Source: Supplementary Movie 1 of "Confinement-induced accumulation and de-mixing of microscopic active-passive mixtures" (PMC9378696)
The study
The authors mix swimming unicellular biflagellate algae, Chlamydomonas reinhardtii (strain CC-125, radius about 4-5 µm), with passive polystyrene beads (radius about 5 µm) in thin microfluidic devices, and study how the beads move when confined with the swimmers.

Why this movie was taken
It shows the basic set-up. Four straight channels run vertically, side by side, each filled with the mixture of algae and beads. The numbers moulded beside them (200, 150, 100, 50) match the channel widths in µm; thin lines mark the side walls. The channels are 14-20 µm deep and join two reservoirs. There is no fluorescent label: algae and beads both appear as small bright objects on a dark background, and are not marked apart. Long-pass filtered light (above 765 nm) was used to avoid phototaxis. Recorded at 10 frames per second. The stated scale is 0.55 µm per pixel, but this copy seems reduced, so use the channel widths as scale. No clock is printed, and many file frames are repeats.

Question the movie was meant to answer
How are algae and beads distributed along and across channels of different widths, and how do they move?

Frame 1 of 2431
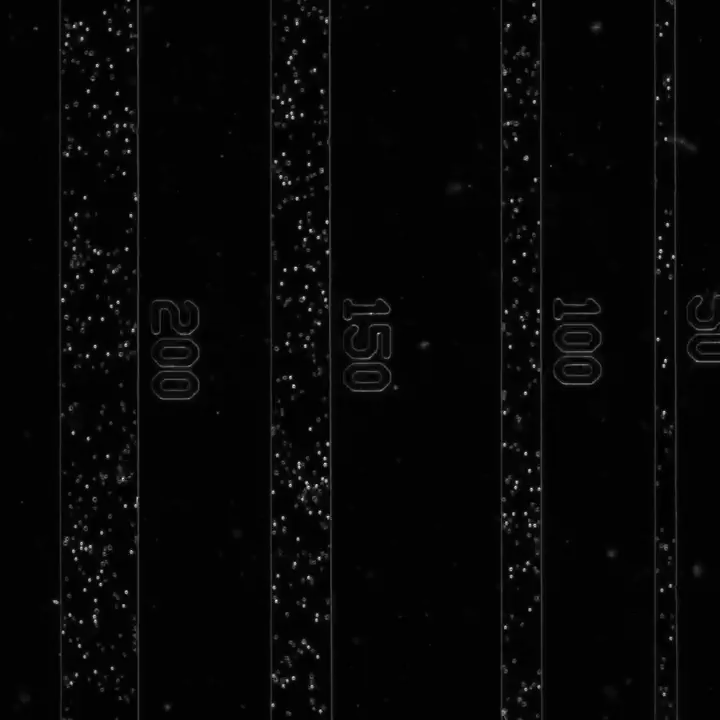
Two populations of similar size share each channel: living Chlamydomonas cells, which propel themselves, and polystyrene beads, which cannot. Chlamydomonas is known to pull itself forward with a breaststroke of its two front flagella, about 50 beats per second, at roughly 100 µm/s, and to scatter off walls largely through flagellar contact. A bead this large would barely diffuse by heat alone, so sustained wandering would have to come from algal flow fields, collisions, brief entrainment by a passing cell, or bulk flow between the reservoirs. At 14-20 µm deep, the channels leave these roughly 10 µm bodies little room to pass over one another, so encounters are nearly two-dimensional. The far-red light lies beyond the range of the eyespot's photoreceptors, so phototaxis should not steer the cells. The experiment asks whether swimming reorganises the beads, and how width matters.

At this moment the mixture fills all four channels, patchily but without large-scale segregation: particles sit mid-channel and along walls, with sparse stretches and a few loose groups, such as one near a wall of the 150 µm channel. The 50 µm channel holds few particles across its width. Compact bright dots and dimmer rings may reflect particle type or depth; one frame cannot separate swimmers from beads.

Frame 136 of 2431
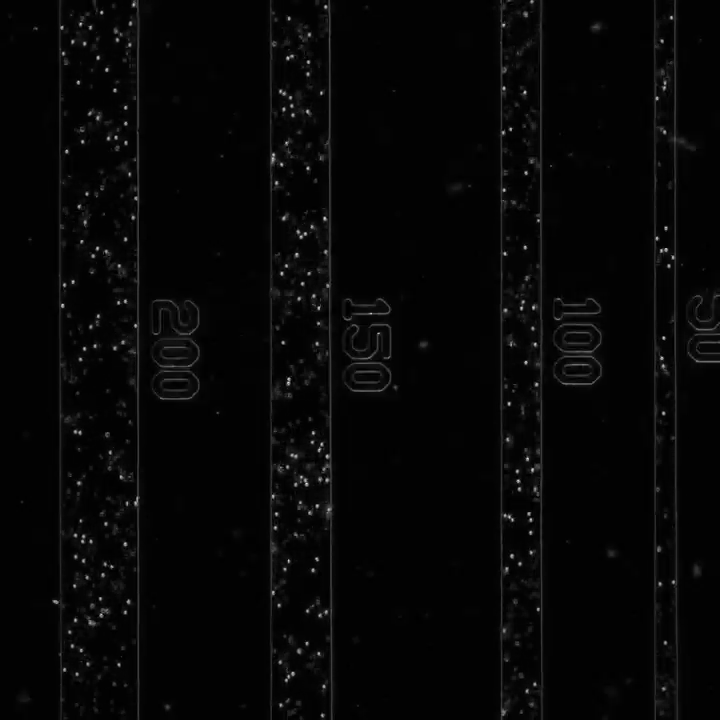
The algae are stirring the mixture locally, while something weaker and steadier starts to carry all of it one way. The faint bodies travel roughly 30 µm in five frames and redraw their whole pattern, whereas the compact bright dots shift only about 2 µm in the same time. This gap in mobility makes the faint bodies the swimmers and most compact dots the beads. A close pair in the 150 µm channel draws from about 24 to 12 µm apart, the crowd below it loosens and regroups, and a small group in the 50 µm channel keeps nearly the same place.

In the three wider channels the beads also move together by 5-8 µm toward the upper reservoir, while a bright body and a clump beside one wall of the 200 µm channel stay fixed. Algal encounters should have no shared direction, so a weak flow between the reservoirs, or a slight tilt, is the likelier cause. Strong flow is excluded.

Swimmers occupy the band 6-16 µm from the side walls about one and a half times as densely as mid-channel, in keeping with the boundary-following known for confined Chlamydomonas (PMC9683786). Beads form no such layer. Beads in the 50 µm channel take the smallest steps.

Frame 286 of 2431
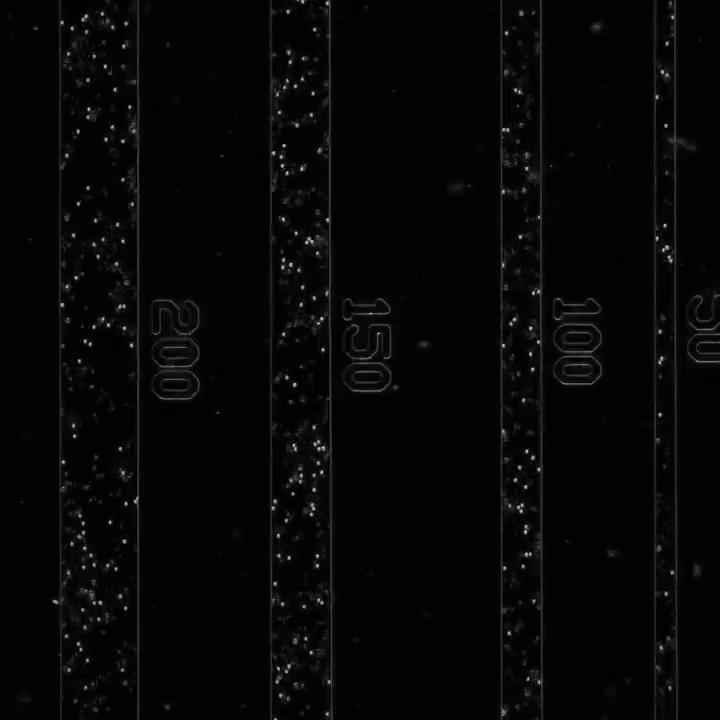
The algae scramble themselves much faster than they scramble the beads. In the wider channels the faint bodies are wholly rearranged, yet about six in ten beads still have the same nearest neighbour, and density along the channels changes little. Most beads only jitter, but about 3 in 100 five-frame steps exceed a whole bead diameter, and the largest twentieth of steps supplies over two-fifths of the squared displacement. Rare, large pushes of this kind fit the entrainment reported when a Chlamydomonas cell meets a smaller bead almost head on (PMC4992151).

The close pair in the 150 µm channel has opened to nearly 30 µm but is still the same two beads, so its earlier closeness was not lasting adhesion. The crowd below it survives with its members rearranged. One bright body about 30 µm from a side wall of that channel has not moved at all and is probably stuck.

The 50 µm channel's small group remains nearly in place. Beads there move about a third less per step than in the other channels, perhaps because fewer swimmers reach them or nearby walls damp the flows.

Beads in the wider channels shift together by another 6-8 µm toward the upper reservoir. No bead layer builds up at the walls.

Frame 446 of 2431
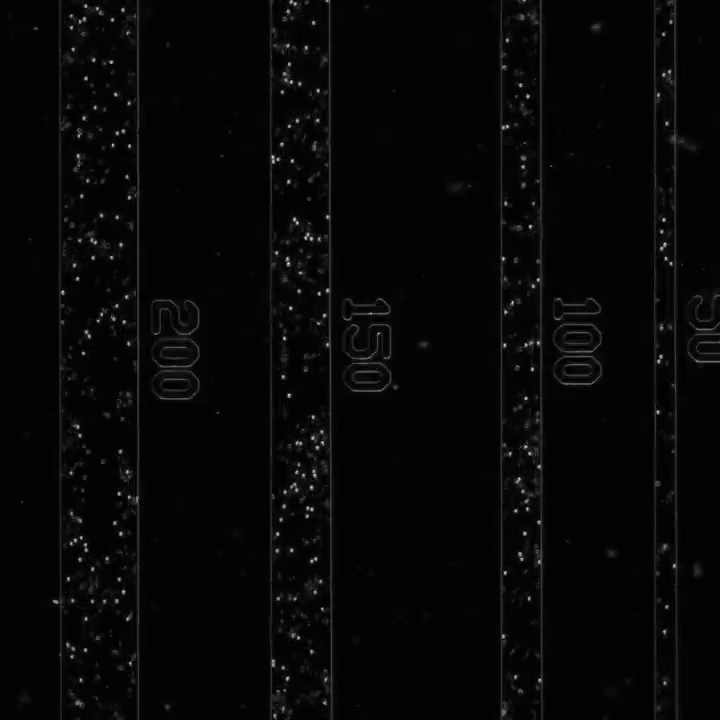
The algae are still shuffling beads locally faster than they disperse them along the channels. In the upper half of the 150 µm channel, a small group of beads keeps its place while its members shift around one another, and the crowd further down persists. Such groups survive because most beads only jitter between rare large pushes from swimmers, and those pushes have no preferred direction. The pair above the crowd has meanwhile separated to about 50 µm, as a few such pushes would do.

The 50 µm group also stays put, but its members have moved into a looser, more elongated arrangement, so swimmers or their flows do reach these beads. Their steps are still the smallest of the four channels.

In the lower 200 µm channel, one stretch now has few beads mid-channel and more toward both walls. Over the interval as a whole, though, beads in this channel are scarcer near the walls than a uniform spread would give, so this is a local fluctuation. Swimmers, by contrast, remain denser close to the walls in every channel.

Beneath the shuffling, beads in the 200 and 150 µm channels drift together by 5-9 µm toward the upper reservoir.

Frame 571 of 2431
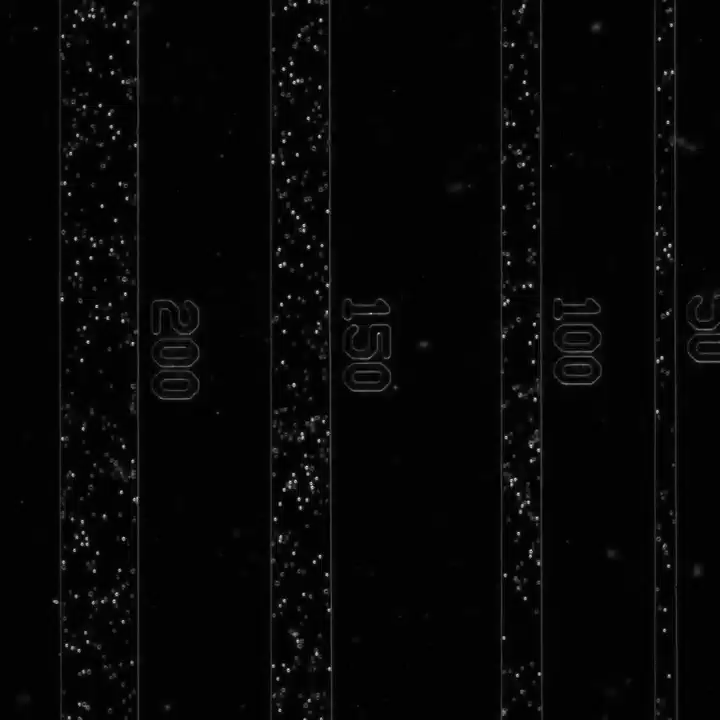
The algae's stirring evens out small fluctuations but not the larger bead patches. In the 200 µm channel, the stretch that was depleted mid-channel has partly refilled, mainly with dim swimmers and a few beads, so the hint of wall accumulation has gone. Above the crowd in the 150 µm channel, swimmers have entered the sparse stretch but the number of beads there has not grown, and the crowd survives with its members rearranged. The bead-free gap beside the lower half of the 200 µm channel's number is also as long as before. Beads leave or enter such patches slowly because large pushes are rare and successive ones point in different directions.

The small group in the 50 µm channel has drawn closer again, but single beads around it do travel: one at its upper edge has moved about 30 µm away, and another further down has moved nearly 40 µm toward it. The group is therefore a changing set of beads, not a bound cluster. The 100 µm channel keeps its crowded stretch and the sparser region below it.

Beads in the three wider channels shift together by 4-5 µm toward the upper reservoir. The narrowest channel again shows the smallest steps.

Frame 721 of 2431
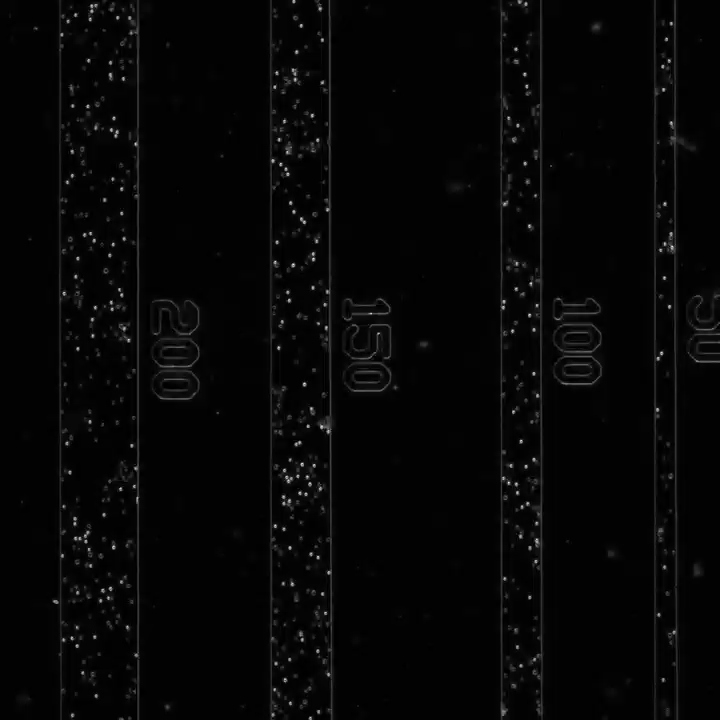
The swimmers redistribute faster than the beads they stir. In the 200 µm channel, the stretch beside and just below the moulded number contains no beads, yet dim swimmers are scattered through it at about the same density as elsewhere. A self-propelled cell can cross such a gap in seconds, whereas a bead must wait for rare entrainments whose directions differ, so bead-poor patches outlast swimmer-poor ones.

In the 150 µm channel the crowd still persists, its beads reshuffled into a tighter core. The 50 µm group keeps its place, though its members have changed arrangement again. The crowded and sparse parts of the 100 µm channel hold about as many beads as before, so there is no sign yet that the sparse part is filling.

The clearest change is shared: beads in the 200, 150 and 100 µm channels have moved 8-11 µm together toward the upper reservoir, and the bead-free gap has moved with them, its edges shifting by more than a bead diameter. A weak flow through the device, or a tilt, would carry patches bodily like this without mixing them. Swimmers stay denser near the side walls, and beads form no steady wall layer.

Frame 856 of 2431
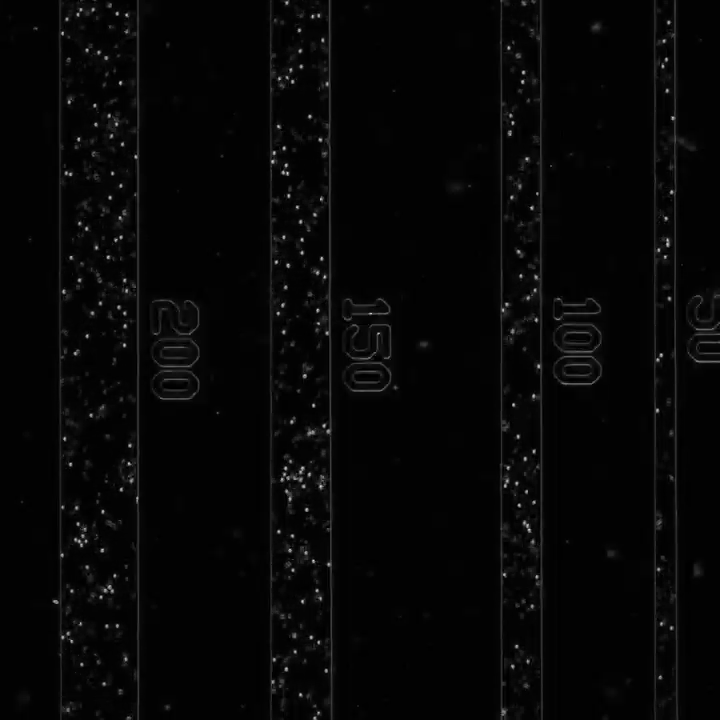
The algae keep driving fast local rearrangement, yet the bead-rich and bead-poor patches still change slowly. In the upper 150 µm channel, a few beads stay close together beside one wall while their spacing and angles change and their neighbours are redrawn. A small group low in the 200 µm channel has drawn tighter in much the same place. The crowd in the 150 µm channel persists, reshuffled. Jitter broken by occasional large pushes would produce this, but repeated regrouping in place also leaves room for weak bead-bead attraction.

In the 50 µm channel the bead that left the group's upper edge has gone a further 30 µm, while the one approaching from below has come about 20 µm nearer, so exchange along the channel goes on even here.

The gap in the 200 µm channel beside and below its number still holds no beads while faint swimmers occupy it. They look smeared here, so their number cannot be judged from appearance alone. Beads in the three wider channels drift another 5-8 µm toward the upper reservoir. Swimmers remain denser near the side walls, whereas beads show no steady wall layer.

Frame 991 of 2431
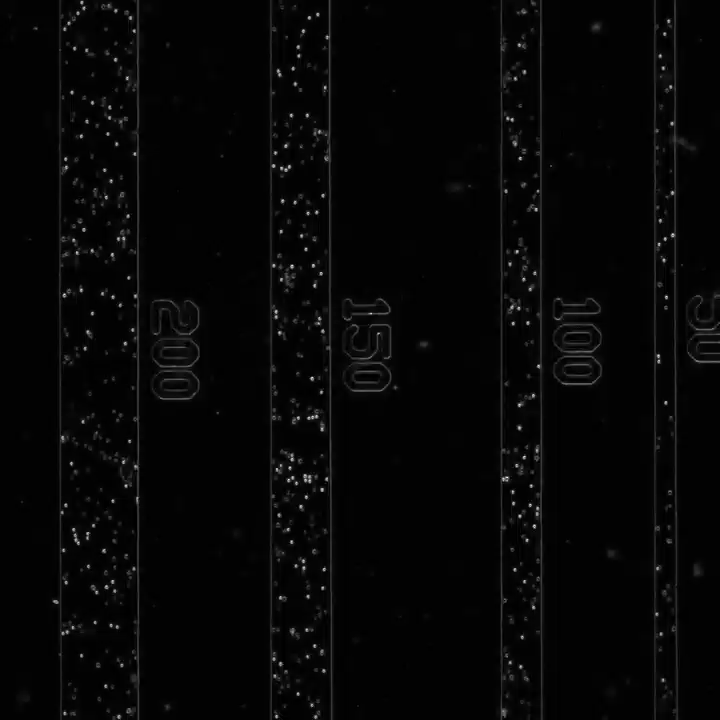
The algae keep turning over the local arrangement while the beads' larger-scale pattern survives. In the 200 µm channel, the stretch beside the lower half of the number and just below it is still free of beads, and its upper part now holds fewer swimmers than usual. Swimmers evidently cross this gap rather than settle in it.

The 150 µm crowd keeps its place but has opened out somewhat, with small groups within it. The tight group low in the 200 µm channel has also loosened. Algal pushes evidently separate neighbours, which argues against strong bead-bead sticking in these groups, though weak attraction remains possible. The 50 µm group is more spread out, and two beads beside one wall further down have barely moved, so the wall may hold them. Steps in this channel are again about a quarter smaller than in the others.

Beads in the 200 and 150 µm channels drift together by 5-6 µm toward the upper reservoir. Swimmers stay about one and a half times denser close to the side walls than mid-channel, without a matching layer of beads.

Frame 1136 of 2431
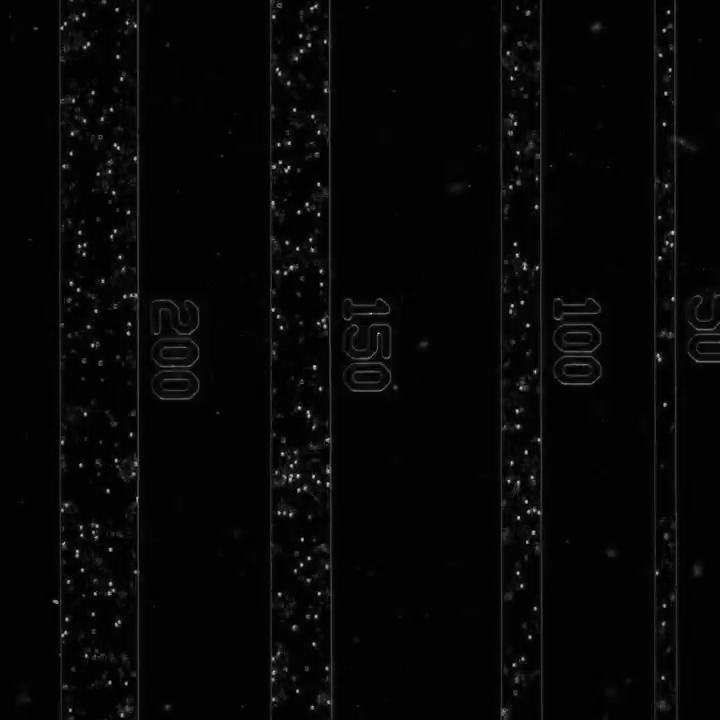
The algae keep rearranging the beads without dispersing them far. The 150 µm crowd first drew part of itself into a row across the channel, then broke into an irregular cluster in nearly the same place. Its beads can evidently change neighbours, so rigid sticking is unlikely for most of them. The row could be chance or brief straining by swimmers' flows, and weak attraction remains possible.

In the 200 µm channel no bead has entered the bead-free gap. Its two ends have instead moved a little way toward the upper reservoir, together with the beads around them, so it is being carried along rather than invaded. Swimmers continue to cross it. Beads in the 200, 150 and 100 µm channels shift by about 4-6 µm in that direction during the interval, as a weak flow or slight tilt would move them.

The 50 µm group still holds its position, although the bead that left its upper edge continues away. Two beads beside one wall further down have barely moved. Beads in this narrow channel again take the smallest steps, and no bead layer builds up at the walls of any channel consistently.

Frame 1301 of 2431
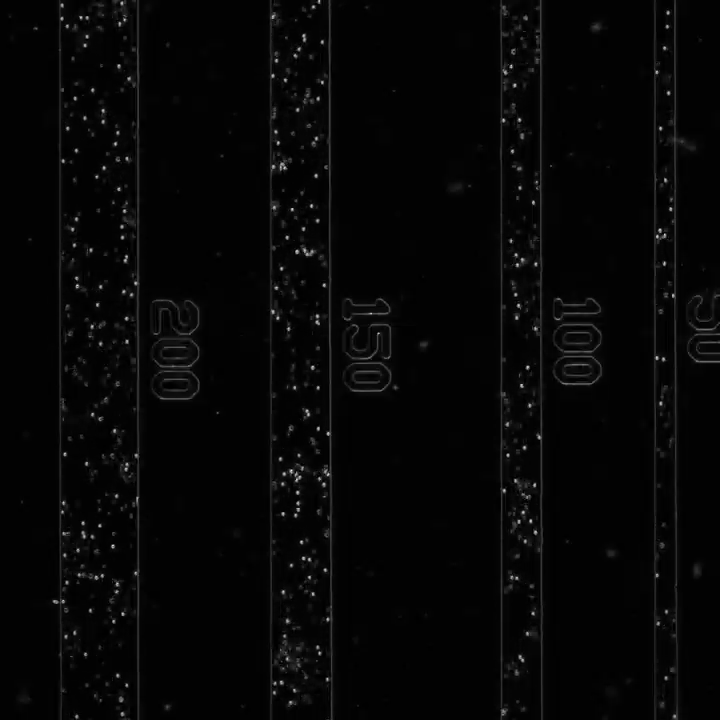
The algae continue to deform bead groups in place, and the direction of that deformation keeps changing. In the 150 µm crowd, several beads drew into a short file along the channel, opposite in orientation to the earlier row across it, then broke out into a looser, branched arrangement. A fixed aggregate should keep its shape, so this favours changing swimmer flows and collisions for the crowd. Just above it, however, two beads stay in contact through most of the interval, turning only slightly, so some pairs may adhere.

In the 200 µm channel, swimmers are unusually dense in the gap beside and below the number's lower half, while no bead has entered it. Another dim group has gathered in the lower 150 µm channel. Swimmer density can thus shift locally faster than bead density, perhaps through chance encounters and crowding.

The 50 µm group keeps its place. Of two beads further along one wall, one stays against it while the other has moved a little more than a diameter away, so only the first may be held. Beads in the 200 µm channel drift about 7 µm toward the upper reservoir.

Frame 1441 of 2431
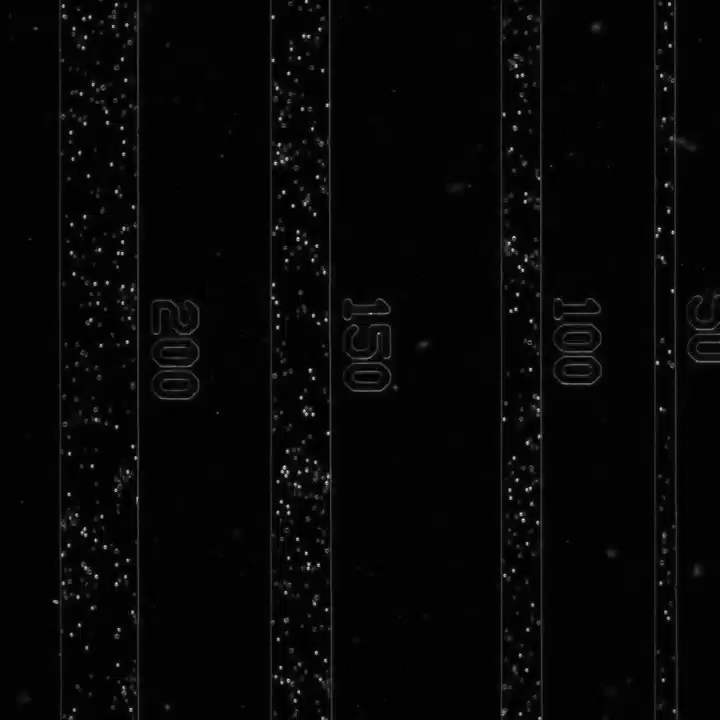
The swimmers gather and scatter within this interval, while the bead patches change more slowly. The dim group low in the 150 µm channel disperses, and a bright-and-dim knot forms in the lower 200 µm channel, then loosens. Chance encounters, perhaps with cells briefly slowing or circling among beads, would make such short-lived groups; lasting adhesion would not. The clump beside one wall of the 200 µm channel remains throughout, its dim halo changing, so swimmers visit something fixed there.

The 150 µm crowd stays in place but splits into a small mid-channel set and another against one wall. The crowded stretch of the 100 µm channel keeps nearly all its beads; the few extra bodies far below it enter from outside the view or are swimmers, so this is not yet dispersal. The gap in the 200 µm channel still holds only swimmers.

In the 50 µm channel, the group loosens but keeps its place. Further along, the bead that had begun to leave the wall is now most of the way across the channel, while its neighbour stays against the wall. Beads in the 200 and 150 µm channels drift 4-7 µm toward the upper reservoir.

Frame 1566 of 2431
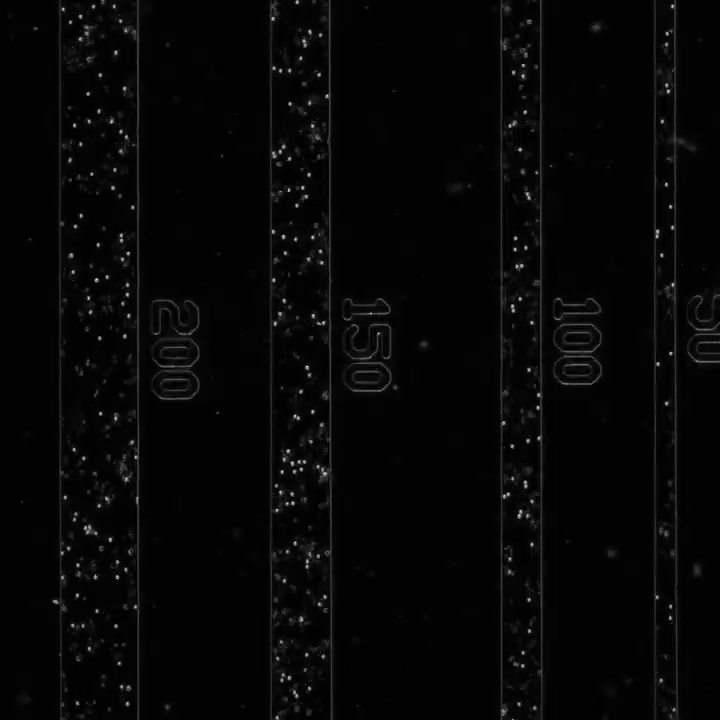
The algae are still kicking beads back and forth within patches, so local order changes much faster than density along the channels. The beads of the 150 µm crowd rejoined across the channel, tightened into a band, then spread into subgroups, one beside a bright, dim-edged knot at the wall. The split in the last note was therefore reversible, not the start of dispersal. In the lower 200 µm channel, one small compact group persists near its old place while another just below has broken up, so encounters probably differ from place to place, although weak attraction could help the first survive.

The crowded stretch of the 100 µm channel holds as many beads as before, so swimmers rearrange it without dispersing it. The gap in the 200 µm channel still contains no beads. Dim bodies look smeared here, so their apparent gatherings, such as one high in that channel, are weak evidence of algal clustering.

Beads in the three wider channels shift together by 5-8 µm toward the upper reservoir; those in the 50 µm channel show no net shift and again take smaller steps. One bead against its wall beside the number has stayed put and is probably held there.

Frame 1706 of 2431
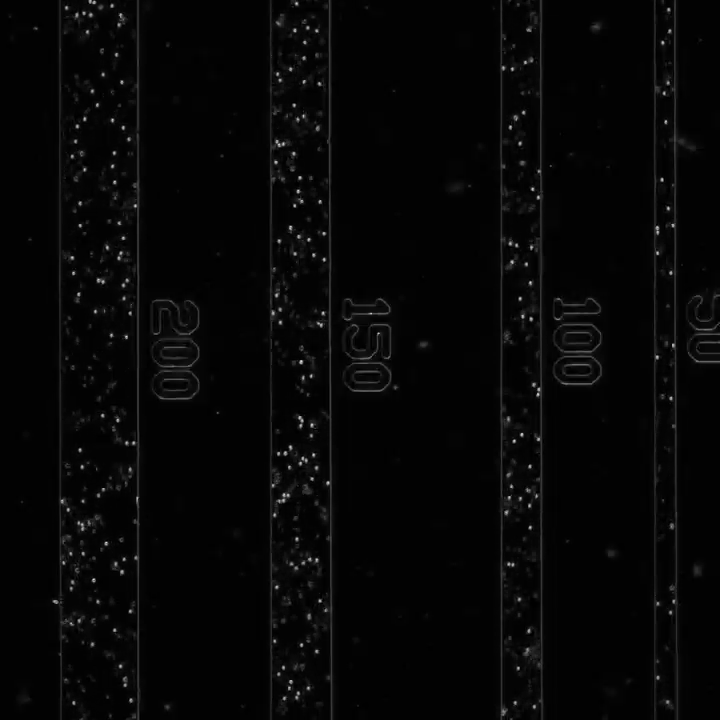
The algae are still making and breaking small bead arrangements, and here one encounter can be followed. In the upper 200 µm channel, around frames 1611 to 1626, a ring-shaped swimmer comes into contact behind a bead, moves along with it for about 20 µm, and has left by the next few frames; the bead then stays where it was dropped. This looks like the direct entrainment known from smaller beads (PMC4992151), and such rare carries move beads far more than ordinary jitter.

Just below the 150 µm crowd, several beads formed a short row, which tilted and then began to break up. The crowd itself reshuffled in place, and the bright, dim-edged knot at its wall is no longer distinct, so that knot was probably a passing encounter. In the lower 200 µm channel, the small compact group loosened and then closed up again near its old place. The gap beside the number still holds no beads.

In the 50 µm channel, the wall bead has shifted by nearly two diameters, so it is only loosely held. Beads in the 200, 100 and 50 µm channels drift about 8-9 µm toward the upper reservoir, while those in the 150 µm channel show no net shift.

